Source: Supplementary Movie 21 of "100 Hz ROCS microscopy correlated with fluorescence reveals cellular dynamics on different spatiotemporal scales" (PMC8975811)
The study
The authors use label-free Rotating Coherent Scattering (ROCS) microscopy, which forms an image from laser light scattered by the cell, to film fast motions in several living cell types.

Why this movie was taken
It belongs to the part on cardiac fibroblasts (human primary atrial) and their long thin protrusions, called tunneling nanotubes (TNTs). No drug is mentioned for this movie; whether cardiomyocytes are in the field is not stated. The panels are not raw images but activity maps computed from a 100 Hz ROCS recording: each pixel shows the standard deviation of intensity differences between frames, in false colour (black/blue low, yellow/white high), so brightness means change, not amount of material. Left column: slow motions, 0-10 Hz; right column: fast motions, 10-100 Hz. Top row: beginning; bottom row: the same 10 min later. The printed clock runs from 0.00 to 4.28 s in every panel, about 0.02 s per frame. No scale bar.

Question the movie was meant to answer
How is motion activity distributed over the cell and its TNTs in each frequency band, and does it differ between the two recordings?

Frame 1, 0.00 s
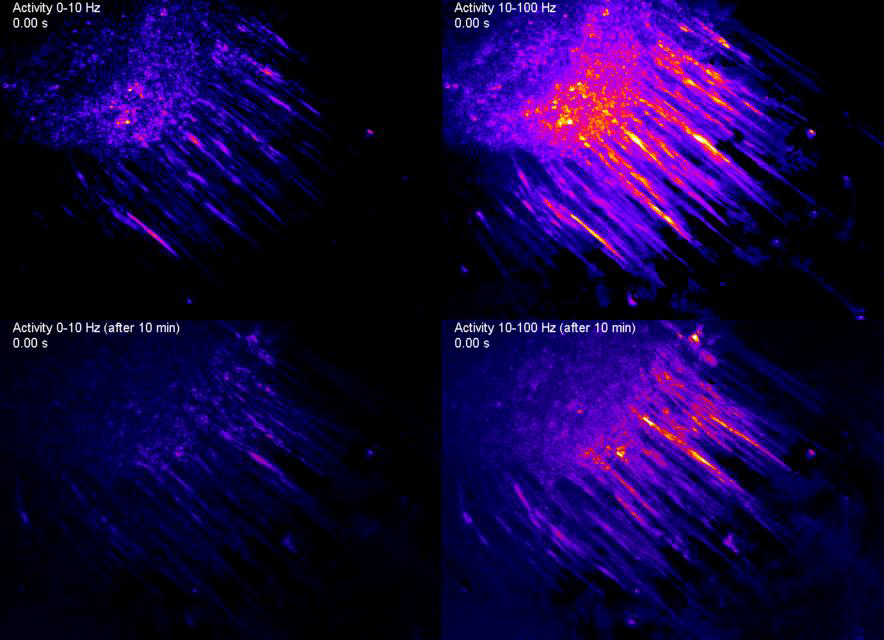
The cell is a human atrial fibroblast, with part of its body and a dense fan of thin, nearly parallel protrusions that the authors call tunneling nanotubes. In other work, such tubes are actin-supported membrane extensions that can link cells and carry vesicles or organelles; no partner cell or cargo transfer can be identified here. The maps probe where the membrane, cytoskeleton and contents move. Fast fluctuations probably combine thermal jitter with motor-driven agitation, whereas slow ones could include cargo transport, tube bending and cortical remodelling.

At the start, the fibroblast is mobile throughout, with fast activity exceeding slow activity if the bands share a scale; the fast band is also far wider. The cell body near the bases of the tubes shows dense, granular fast activity, consistent with jostling vesicles or a fluctuating cortex. The tubes are active in elongated segments rather than evenly, suggesting local differences in tension, attachment or contents. One outlying tube is strong in both bands, so it probably moves over several timescales.

Ten minutes later the tubes persist. Activity in the granular cell body is less than half as strong in both bands, whereas the far-side tubes lose only about a fifth of their fast activity and no clear slow activity. Calmer cytoplasm or firmer adhesion could explain the quieter body. However, isolated specks beyond the tubes, apparently on the glass, also lose about half their fast activity and the background is hazier, so a focus change probably contributes.

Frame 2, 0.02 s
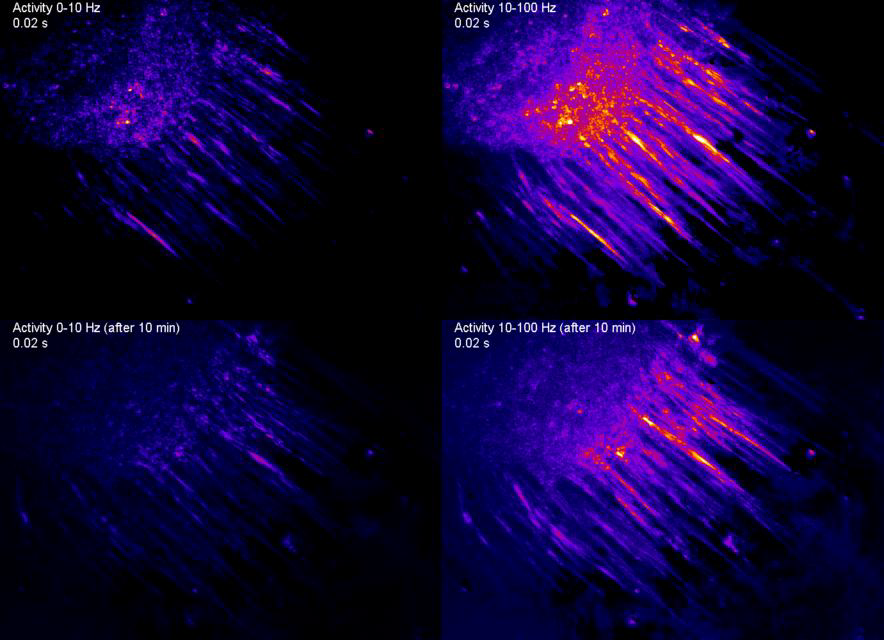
The fibroblast shows no visible redistribution of motion over these 0.02 s: the same granular spots in the cell body and the same tube segments stay active in both bands, and the recording made 10 min later is equally unchanged. This is what the biology would predict, since motor-driven cargo in other cells travels at up to roughly a micrometre per second, or only about 20 nm in this time, and actin remodelling of a tube generally takes seconds or longer. In the first recording, weak activity over the body and tubes drops by about a fifth at once while strong sites barely change; so uniform a step is probably a change in display scaling after the opening frame, not the cell calming.

Fast jitter can reverse many times within such short periods, but these maps report its amplitude rather than each displacement. Each slow map behaves as if it pools about 0.5 s and is refreshed only every 0.1 s; each fast map pools about 0.15 s. Persistence here therefore does not yet show that a hot segment's tension, attachment or contents are stable, and the difference between the two recordings remains as described.

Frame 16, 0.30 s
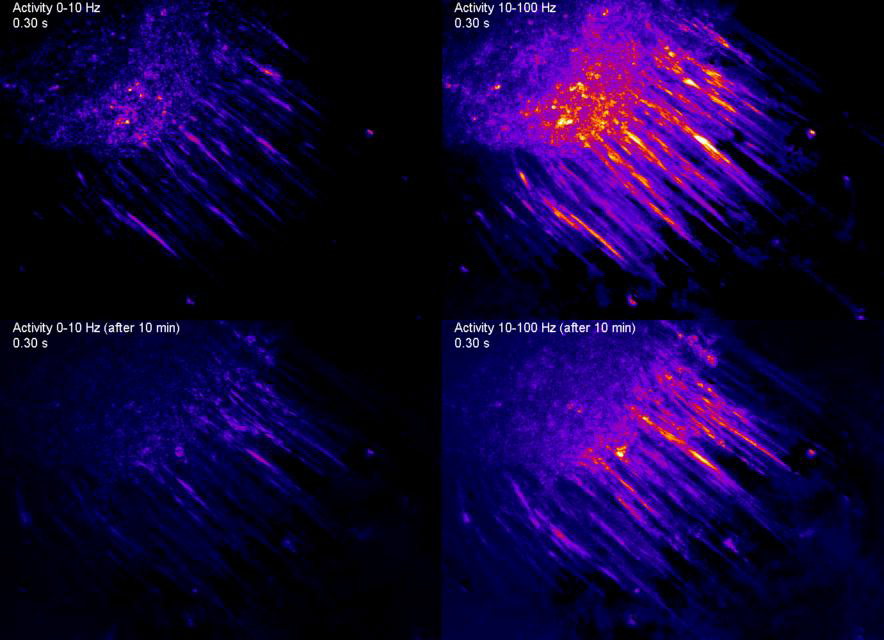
Individual tubes now change their agitation independently while the fibroblast's overall pattern of motion holds. In the first recording, the outlying tube's strong fast segment first strengthens until about 0.16 s and then weakens, as short patches nearer the cell body on that side become more active. Segments among the tubes on the far side of the fan also strengthen, and slow motion grows in one of them, whereas the outer part of a long central tube quietens. Such opposite changes argue against whole-cell shaking or a uniform focus drift as their cause. They probably reflect local bending, brief slackening or re-tensioning, or vesicles jostling inside the tubes; the activity maps cannot separate these.

In the later recording, a fast hotspot at the cell's upper margin fades within about 0.1 s, as a brief displacement would if it dropped out of the analysis window. Slow activity rises modestly along several tubes near their bases, while the cell body stays quiet. Cargo could contribute, but no active patch clearly travels along a tube.

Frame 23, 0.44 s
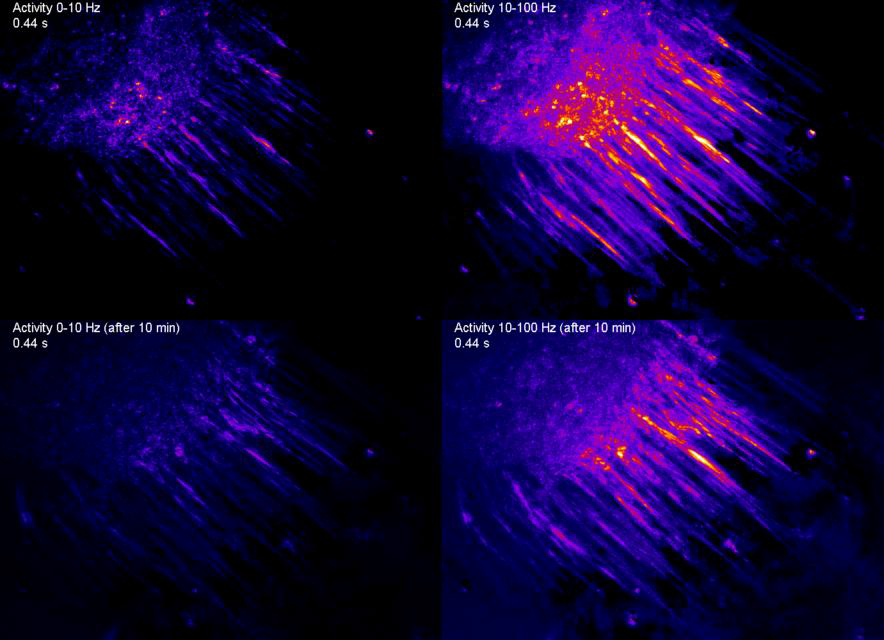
Agitation rises in the fibroblast's central tubes near their bases as the outlying tube calms. In the first recording, the outlying tube keeps losing activity in both bands, and the short patch that had risen nearer the cell body subsides too, so that rise was transient. Meanwhile several neighbouring central tubes strengthen progressively in the fast band; slow activity rises in some of them but not in others. A far-side stretch remains the most agitated tube site and gains slow activity.

Because adjacent tubes rise together, they may share a disturbance at their common base, such as a cortical shift that loosens them, although independent bending or vesicle jostling remains possible. The hotspots in the cell body hold their places, which favours a local cause over whole-cell movement. The gradual rise may partly reflect the analysis window.

In the later recording, one tube's fast segment intensifies while the slow map hardly changes. The cell body remains quiet, and no active patch clearly travels along a tube.

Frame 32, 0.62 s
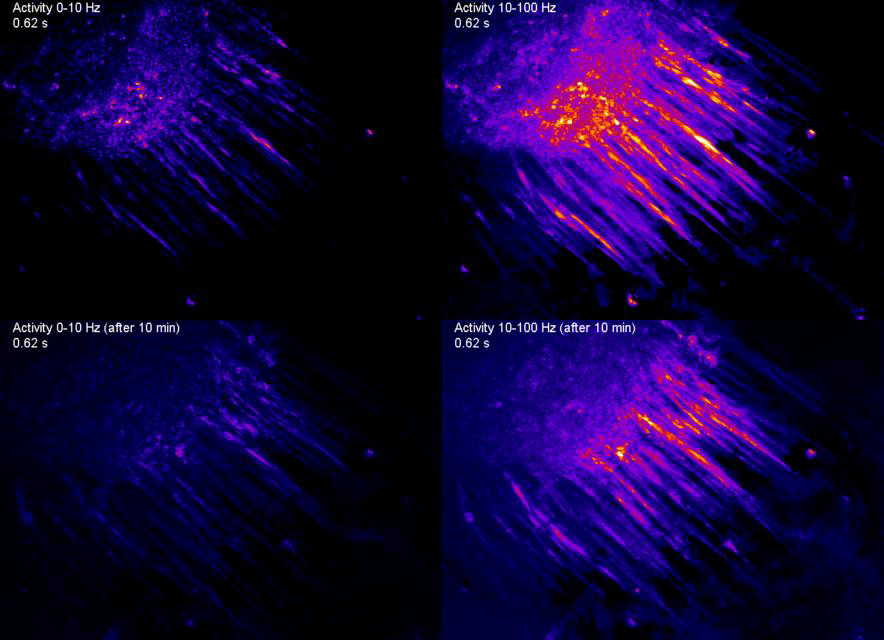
The fibroblast's central tubes settle while a far-side tube takes up the burst of agitation. In the first recording, the central tubes' fast segments near the bases weaken together over this interval, and slow activity falls in most of them. This joint rise and fall fits a brief shared disturbance at the base, but it does not prove one: short, separate movements entering and leaving the analysis window would look similar.

On the far side, one short tube segment strengthens by about a third in the fast band and doubles its slow activity, while the neighbouring tube's stretch stays strongly active and the granular hotspots in the cell body persist. The calming is therefore local, and the longer-lived activity may mark slacker or less firmly attached tube stretches, or sites of continual vesicle jostling.

In the later recording, the tube segment that had just intensified also fades, and slow activity dims along a few tubes near their bases. A compact fast hotspot by the bases persists, so even the quieter cell combines short bursts with steadier local motion. No active patch clearly travels along a tube.

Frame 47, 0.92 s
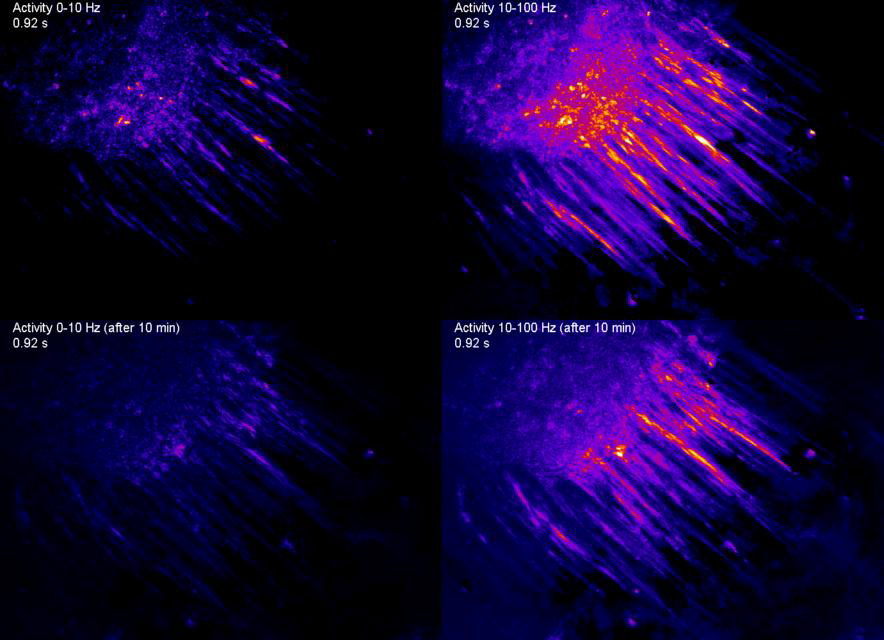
The fibroblast's tubes now develop slow motion at a few discrete sites. In the first recording, slow activity builds in two short segments well out along the far-side tubes, one on the tube whose fast burst has just subsided and one within the stretch that has stayed strongly active in the fast band. A slower displacement, a local bend or a vesicle shifting inside the tube, has probably been added to the jitter; because slow maps pool about three times longer than fast ones, the lack of a simultaneous fast rise does not prove separate motions. Neither segment travels. Movie 20 of the same study shows this cell's scattered-light image over about a second: neighbouring points along these tubes brighten and dim together without delay, which fits a stretch bending or bobbing as a unit better than a packet moving along it.

Several central tubes strengthen again in the fast band while the one nearest the far side keeps calming; recurrent bouts now seem likelier than a single disturbance. The cell body's main slow hotspot persists.

In the later recording, fast segments intensify along far-side tubes and at one spot on a tube at the opposite edge, with little slow change. These tubes therefore remain mobile although the cell body stays quiet.

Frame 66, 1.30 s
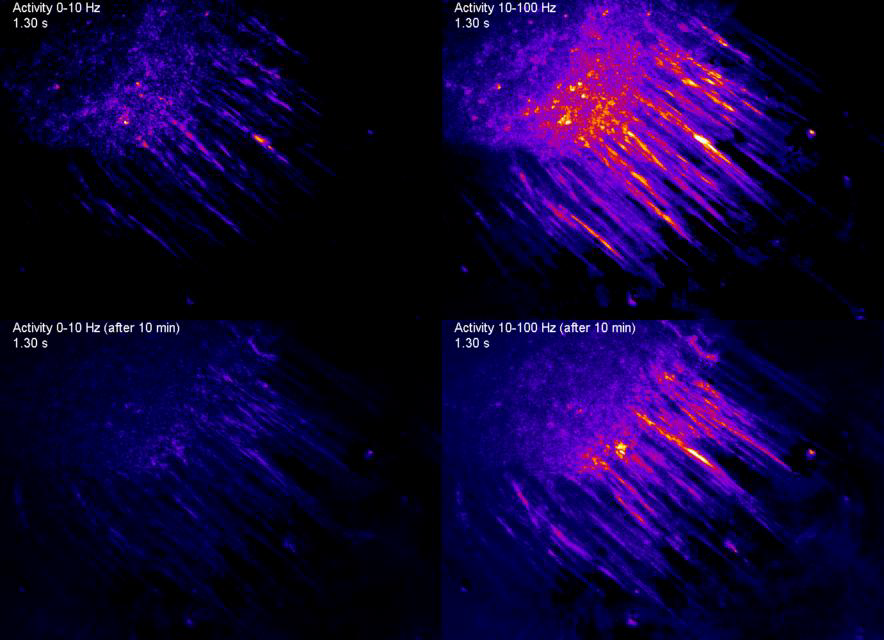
The fibroblast's two slow-moving tube sites now part ways. In the first recording, the segment nearer the cell body loses its slow activity over about 0.4 s while the one farther out stays active in both bands. With each slow map pooling half a second, the loss fits one brief bend or shift passing out of the analysis, so its true duration is unknown. The outer stretch combines continuing jitter with slower displacement, probably because it is slack, weakly attached or holds a restless vesicle. Slow motion also rises along several central tubes near their bases, accompanied by a fast rise farther along one of them, so gentle bending and jitter there may be parts of the same movement. A third far-side segment strengthens sharply in the fast band.

In the later recording, fast activity concentrates in one short stretch of a far-side tube and in a compact spot by the bases, while the spot on the opposite-edge tube fades, so that earlier rise was brief. Slow activity near the bases declines, but a thin curved structure at the cell's upper margin gains it from about 1.1 s, possibly a membrane fold or bent protrusion shifting. The quieter cell thus still moves locally at its edge. No active patch clearly travels along a tube.

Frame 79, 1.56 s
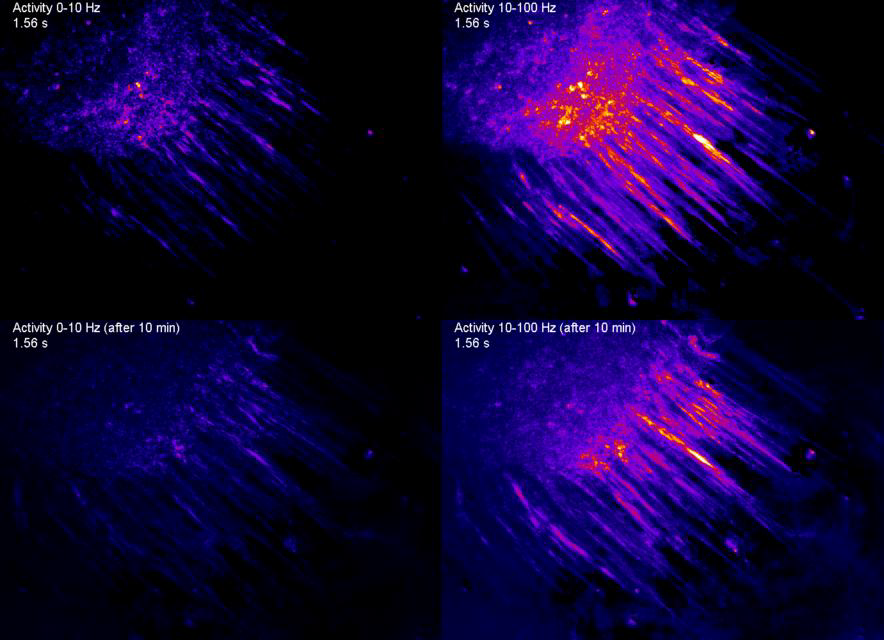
Slow motion leaves the fibroblast's outer tube site while its rapid jitter continues. In the first recording, the slow activity that had outlasted its neighbour's fades over about 0.3 s, yet the same stretch remains the most active tube site in the fast band. A brief bend or shift superimposed on a persistently slack, weakly attached or vesicle-bearing stretch would fit; the fade is a displacement passing out of the analysis window as much as a motion stopping.

A central tube near its base loses about a quarter of its fast activity and some slow activity, so it calms over both timescales. The outlying tube instead develops a compact spot of slow motion with fast activity at the same place, perhaps a vesicle or a local kink. It does not visibly travel. In the cell body, one hotspot strengthens in both bands while its neighbours change little, which favours independently moving vesicles or cortical patches.

In the later recording, the compact fast hotspot by the bases dims, so it was less steady than I suggested earlier. Activity rises modestly among far-side tubes near the upper margin, and the strongest tube stretch there persists.

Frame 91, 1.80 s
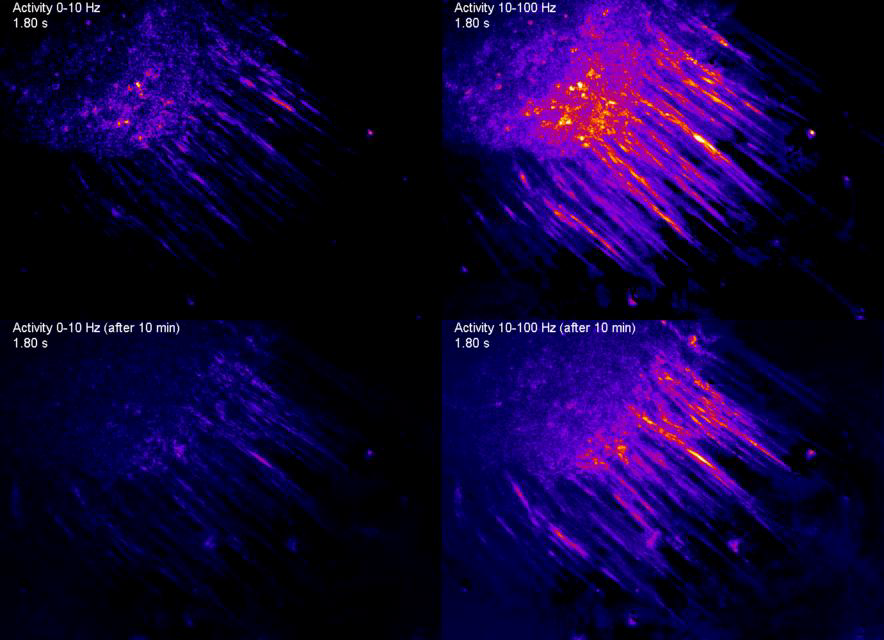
The fibroblast's slow motion moves to a new stretch of tube while much of the fan calms. In the first recording, a short segment well out on a far-side tube gains slow activity, mainly from about 1.7 s, without a simultaneous fast rise. This again suggests a local bend or cargo shift, now on a different stretch from the one that recently settled. The persistently jittering far-side stretch dips in the fast band, as does a segment on the adjacent tube, so even the most mobile sites fluctuate. The outlying tube's fast segment also weakens and its slow spot begins to dim. The cell body's fast hotspots persist.

In the later recording, a tube stretch that already jittered strongly gains slow motion, reinforcing that the two can be superimposed. A compact patch among the lower tubes also appears in both bands, perhaps a vesicle, a membrane bulge or material drifting into focus. The curved structure at the upper margin loses slow activity as a small fast hotspot sharpens there. Two segments on the outlying side strengthen, while the patch by the bases keeps dimming: activity is redistributing rather than simply declining.

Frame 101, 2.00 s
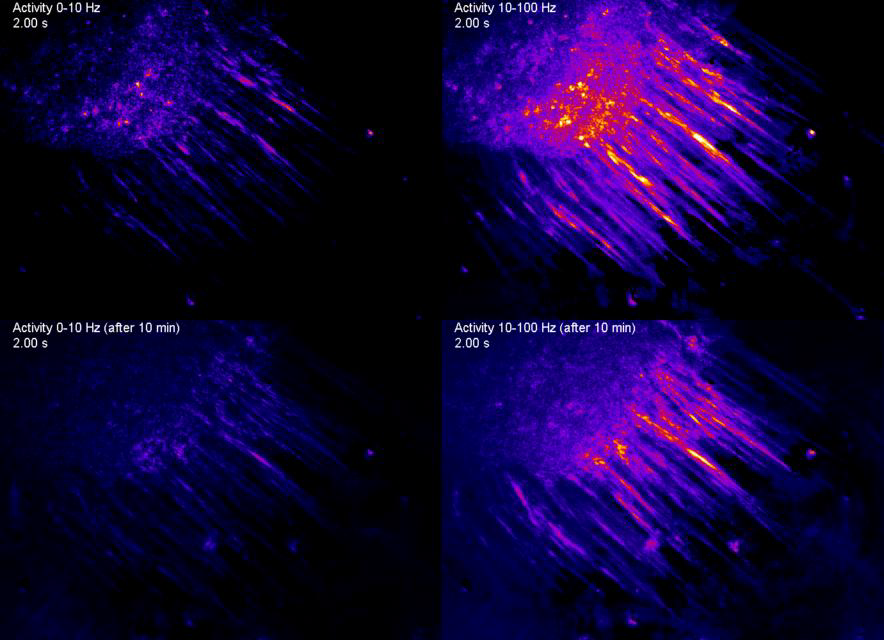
The fibroblast's far-side and central tubes enter a burst of rapid agitation together. In the first recording, the far-side segment that had just gained slow motion now strengthens most in the fast band, so its slow and fast movements probably belong to one event that the longer slow window registered earlier. From about 1.9 s a long stretch of one central tube also strengthens sharply in the fast band without a slow rise, supporting recurrent bursts over a single disturbance. This favours a rapid tube fluctuation, perhaps after a brief loss of tension or attachment, over a large slow bend. The persistently jittering far-side stretch recovers its fast activity, and slow motion rises in its neighbouring segments; repeated small bends or cargo shifts there seem likely. The cell body's hotspots stay in place, while the outlying tube's slow spot fades.

In the later recording, the outlying-side segments quieten and the upper-margin hotspot dims, so those rises were brief. The fast patch by the bases intensifies again, with modest slow activity nearby; its dimming was thus a fluctuation rather than a lasting decline.

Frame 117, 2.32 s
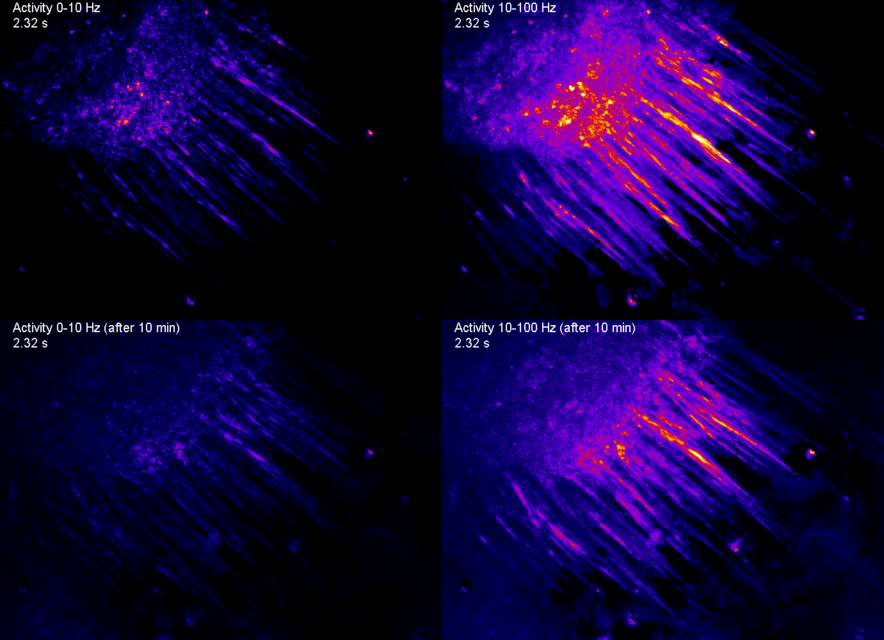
The burst in the fibroblast's central tube subsides, first near its base. In the first recording, the basal stretch loses much of its fast activity by about 2.1 s, while a stretch farther out stays strong before easing slightly. The burst was therefore brief, and its uneven end suggests that tension or attachment recovers locally rather than along the whole tube at once. The persistently jittering far-side stretch strengthens further in the fast band even as its slow activity peaks and eases, again separating the two motions.

On another far-side tube, a compact slow segment dims as weaker slow motion extends along the tube, more like a bend spreading out than cargo travelling as one packet. Slow activity also rises among the cell body's granular spots, probably from vesicle or cortical rearrangement.

In the later recording, the upper-margin and lower-tube patches fade, while a fast segment on the outlying side strengthens again, so that side too fluctuates in recurrent bouts.

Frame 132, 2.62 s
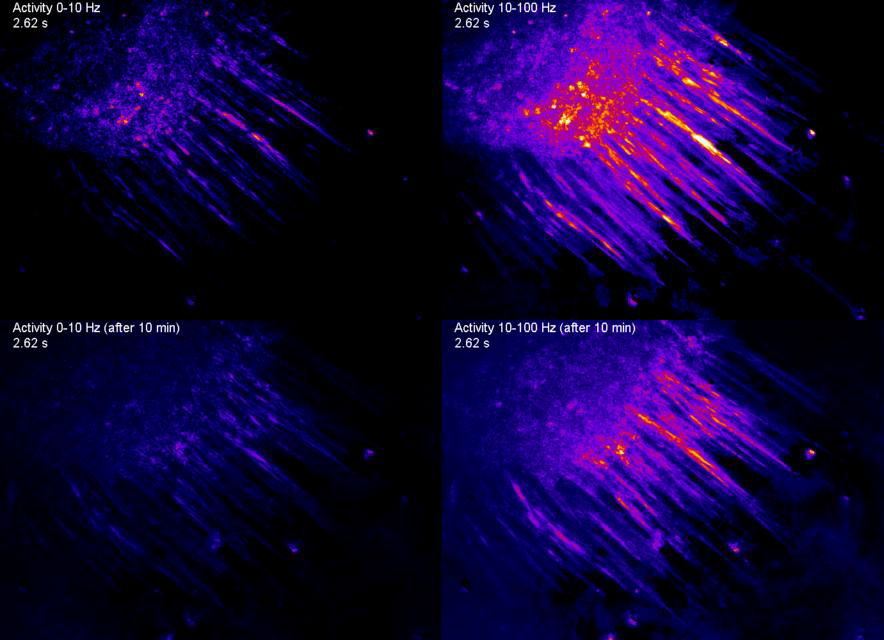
The fibroblast's persistently jittering far-side stretch begins another slow displacement, strengthening the case for recurrent small bends or cargo shifts there. In the first recording, its slow activity builds from about 2.5 s in two neighbouring segments, while its already strong fast activity also rises. The simultaneous increase suggests looser restraint or a vesicle moving within the tube, but the segments brighten in place, so transport remains unproven. On the adjacent far-side tube, slow motion stays spread along its length, still more like bending than a single moving packet.

The outlying tube resumes rapid agitation along a longer stretch without a matching slow rise, favouring renewed jitter over a sustained bend. The cell body's hotspots hold their places.

In the later recording, slow activity near the bases fades and the strongest far-side fast stretch weakens slightly. Two compact patches among the lower tubes gain slow motion, perhaps membrane bulges or loose material drifting nearby, so they are weak evidence for tube dynamics.

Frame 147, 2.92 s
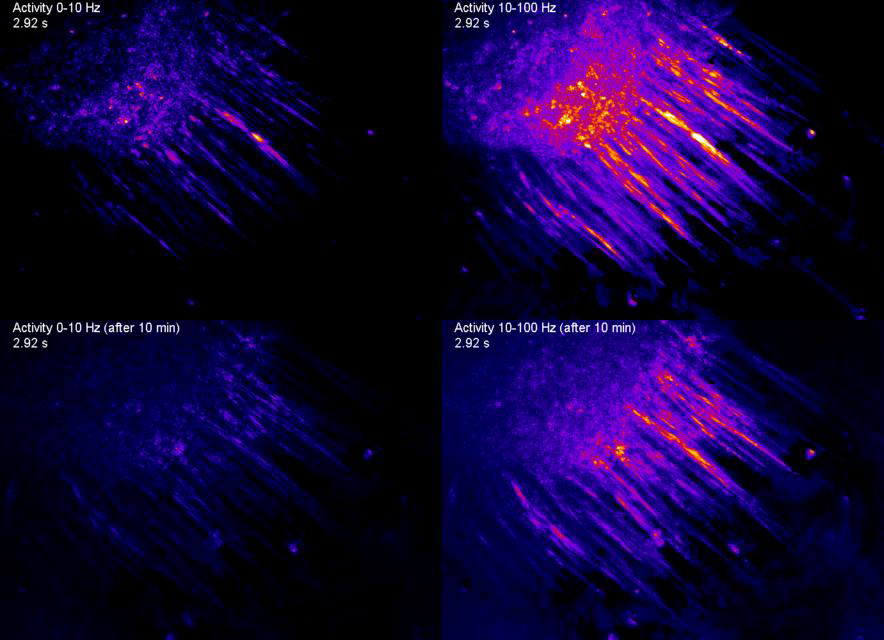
One of the fibroblast's far-side tubes makes its strongest slow displacement so far as its neighbour falls quiet. In the first recording, slow activity on the persistently jittering tube builds over about 0.2 s and then holds, peaking at one compact site while the stretch beyond it also joins in. Fast activity stays high at the peak and rises clearly in the segment nearer the cell body, so looser restraint remains possible alongside a bend or cargo shift added to the jitter. The peak stays in place, which favours local bending or a tethered vesicle over transport.

The adjacent far-side tube loses its slow motion and about two fifths of its fast activity from about 2.7 s, perhaps because it has tightened, re-attached or left the focal plane; neighbouring tubes are not moving as a unit. A short patch where a central tube meets the cell body gains slow activity, perhaps a cortical shift at its root. The outlying tube calms nearer its base but keeps jittering farther out.

In the later recording, slow motion falls at the strongest far-side stretch and the lower-tube patches keep theirs, while a segment on the outlying side strengthens modestly.

